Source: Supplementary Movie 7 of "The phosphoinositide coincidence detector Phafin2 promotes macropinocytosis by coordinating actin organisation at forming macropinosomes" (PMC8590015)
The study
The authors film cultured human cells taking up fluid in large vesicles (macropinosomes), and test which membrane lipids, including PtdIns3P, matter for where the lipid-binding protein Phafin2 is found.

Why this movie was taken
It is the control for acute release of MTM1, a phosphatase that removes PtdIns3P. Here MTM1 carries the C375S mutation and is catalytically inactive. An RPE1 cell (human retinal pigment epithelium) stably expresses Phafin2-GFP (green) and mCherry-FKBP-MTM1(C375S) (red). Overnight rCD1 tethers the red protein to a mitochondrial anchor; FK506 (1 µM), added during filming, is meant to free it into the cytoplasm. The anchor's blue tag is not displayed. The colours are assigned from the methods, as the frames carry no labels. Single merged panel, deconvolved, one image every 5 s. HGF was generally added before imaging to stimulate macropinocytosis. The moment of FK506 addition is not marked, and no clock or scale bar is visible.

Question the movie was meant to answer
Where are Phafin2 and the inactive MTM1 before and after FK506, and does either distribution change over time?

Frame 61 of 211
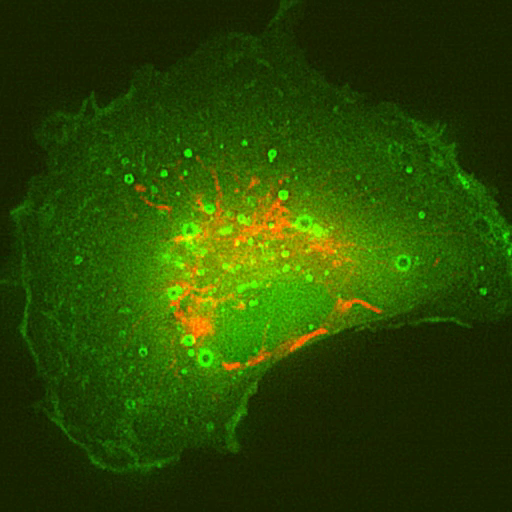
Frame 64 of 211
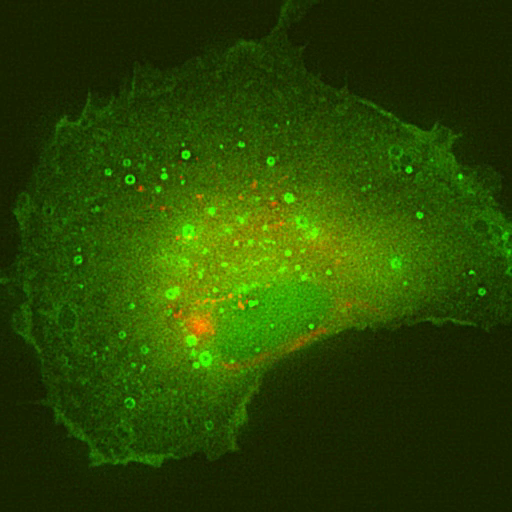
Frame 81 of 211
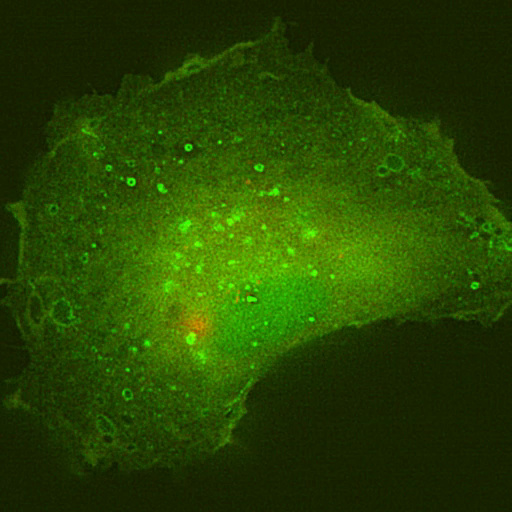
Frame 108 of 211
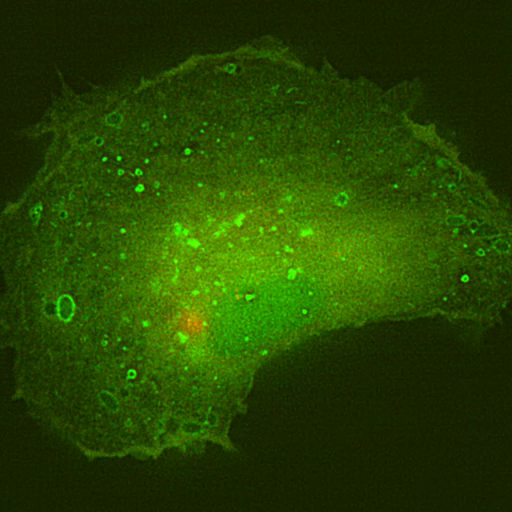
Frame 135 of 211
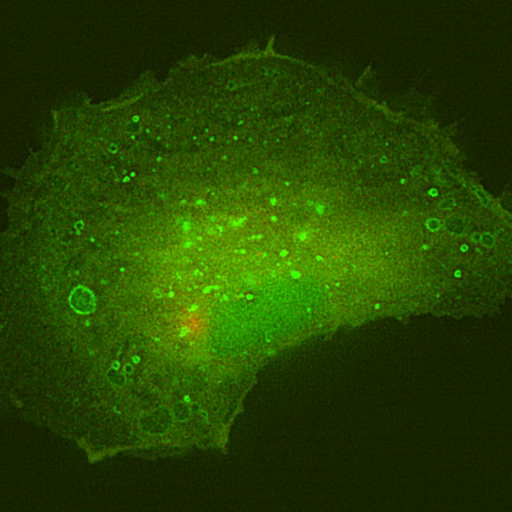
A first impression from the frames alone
Two touching macropinosomes, both coated at first, fuse only after one has lost and regained Phafin2. Seen: both compartments carry Phafin2 and lie against each other by about frames 91-103 without fusing. The outer one is almost uncoated at frames 108-109 while its neighbour stays bright. Both are coated again at 115, and one large compartment remains at 121. The first coat and contact were therefore not enough for fusion, but the second was soon followed by it. Known: in this cell type Phafin2 arrives in an early phase and a later endosomal phase, and the later one needs PtdIns3P. Inference: only the second coat may mark a fusion-competent, PtdIns3P/Rab5/EEA1-bearing membrane. The coat state is also set vesicle by vesicle, even between touching neighbours. This is one clear pair, so the link is correlative.

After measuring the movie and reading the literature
Two touching vesicles merge after delayed second coat
In one pair of fluid-filled vesicles, merging came only after about two minutes of contact, once the younger vesicle had nearly lost and partly regained its Phafin2 coat; the source paper already states and counts this rule.

The lipid state, the cause of fusion and the strict rule could not be tested here: this movie has no PtdIns3P, Rab5 or EEA1 marker and no z-stack, and the inhibitor movie could not be scored.

What is seen is one event. Two large macropinosomes at the left edge lie together from about frame 88-91 to 117, a little over two minutes, without merging. The outer one gains a Phafin2 ring (about 138 grey levels at frames 102-104), nearly loses it (103-108 at 107-112) and partly regains it (112-119 at 113-117). The regain is small, and in the gap the ring still sits near the upper edge of cytosol values, so 'nearly lost' is the fair word. The inner vesicle brightens almost steadily and has no gap, so it is probably older. The wall between them disappears between frames 117 and 118, and the joined area (637-684 px2) is close to the sum before (588-610 px2), so they fused. Steady sharpness, a crisp neighbour and a visible dark lumen speak against focus loss, though a z shift of one vesicle is not excluded.

The best explanation is ordinary maturation: the outer vesicle is newly closed, passes the short first phase, begins its endosomal phase and then fuses.

I examined five fusions in this cell. The complete sequence is seen in 1 of 5. Two of 5 fit fusion of coated, second-phase partners: this pair and a small vesicle that fuses at frame 92 after long contact. Three are equivocal. At 71-72 one partner looks coated for a single frame. At 127-128 both rings are faint. At 143-144 a bright vesicle joins one whose ring is within the cytosol range. These may be early second-phase vesicles, but they prevent the claim that a clear second coat on both partners is required. None of the four other movies gives a clear repeat; Movie 1 has one ambiguous case.

The finding is not new. The source paper says that first-phase macropinosomes do not fuse even in extensive contact, whereas second-phase ones readily do, and plots this for 53 macropinosomes in Figure 1f. Figure 2 places RAB5 and Rabankyrin-5 after the first pulse, and Figure 3 ties the second phase to PtdIns3P and VPS34. The first reader's inference is therefore largely the authors' own. This pair adds one example in a movie made for another purpose. A role for Phafin2 itself in permitting fusion is neither shown nor excluded.

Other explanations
1. Vesicle age, actin loss or Rab5 arrival sets competence and the second coat is a co-timed marker. About 60%, compatible with the best explanation. For: RAB5 and Rabankyrin-5 rise after the first pulse (Fig. 2c, g, k). Not separable here.
2. The outer coat left the focal plane at 107-111. About 10%. For: smaller dark lumen. Against: neighbour sharp, sharpness steady, lumen visible.
3. Chance fusion after long contact, unrelated to coat phase. About 12% for this pair. For: 3 of 5 fusions here are equivocal. Against: the paper's n = 53 comparison.
4. Projection overlap or loss of one vesicle. Under 5%: septum gone in one step, area conserved.
5. One mature partner is enough. About 12%. For: at 143-144 the bright partner (178-212, above all nulls) fuses with one whose ring (95-114) sits within nulls (5-33% of nulls as high). Against: a faint ring is visible at 143, possibly second-phase onset.

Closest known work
PMC8590015 (source, opened): the same rule over 53 macropinosomes. Left as new: nothing beyond one further example.
PMC514490 (opened at passages): Rabankyrin-5, a Rab5/PI(3)P effector that stimulates early-endosome fusion and localises to macropinosomes; notes homotypic macropinosome fusion in EGF-stimulated A431 cells; no Phafin2 phases.
PMC8325962 (opened at passages): repeats biphasic Phafin2 recruitment and cites Pedersen 2012 on Phafin2 and endosome fusion; concerns tubules.
PMC10397212 and PMC8980073 (search abstracts only, not opened): contact-driven endosome maturation; Rab5/Rab7 macropinosome fusion in Dictyostelium.

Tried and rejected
Repeated frames and global focus loss as causes of the gap: not supported. Tests that could not be made or did not help: Movie 5 (VPS34 inhibitor) shows touching coated vesicles at frames 4-13, but one shrinks to a spot, so fusion and collapse cannot be told apart. Movie 6 (active MTM1): vesicle outlines too poor. Movie 2: overview only. Movie 1: a cluster touches without fusing at 21-45; a small vesicle whose coat fades about 37-41 and returns probably merges at 51-52 with a neighbour whose coat had weakened, so it neither clearly supports nor refutes. The ring test could not establish the dim partners as coated or uncoated. No complete blind count of pairs was made.

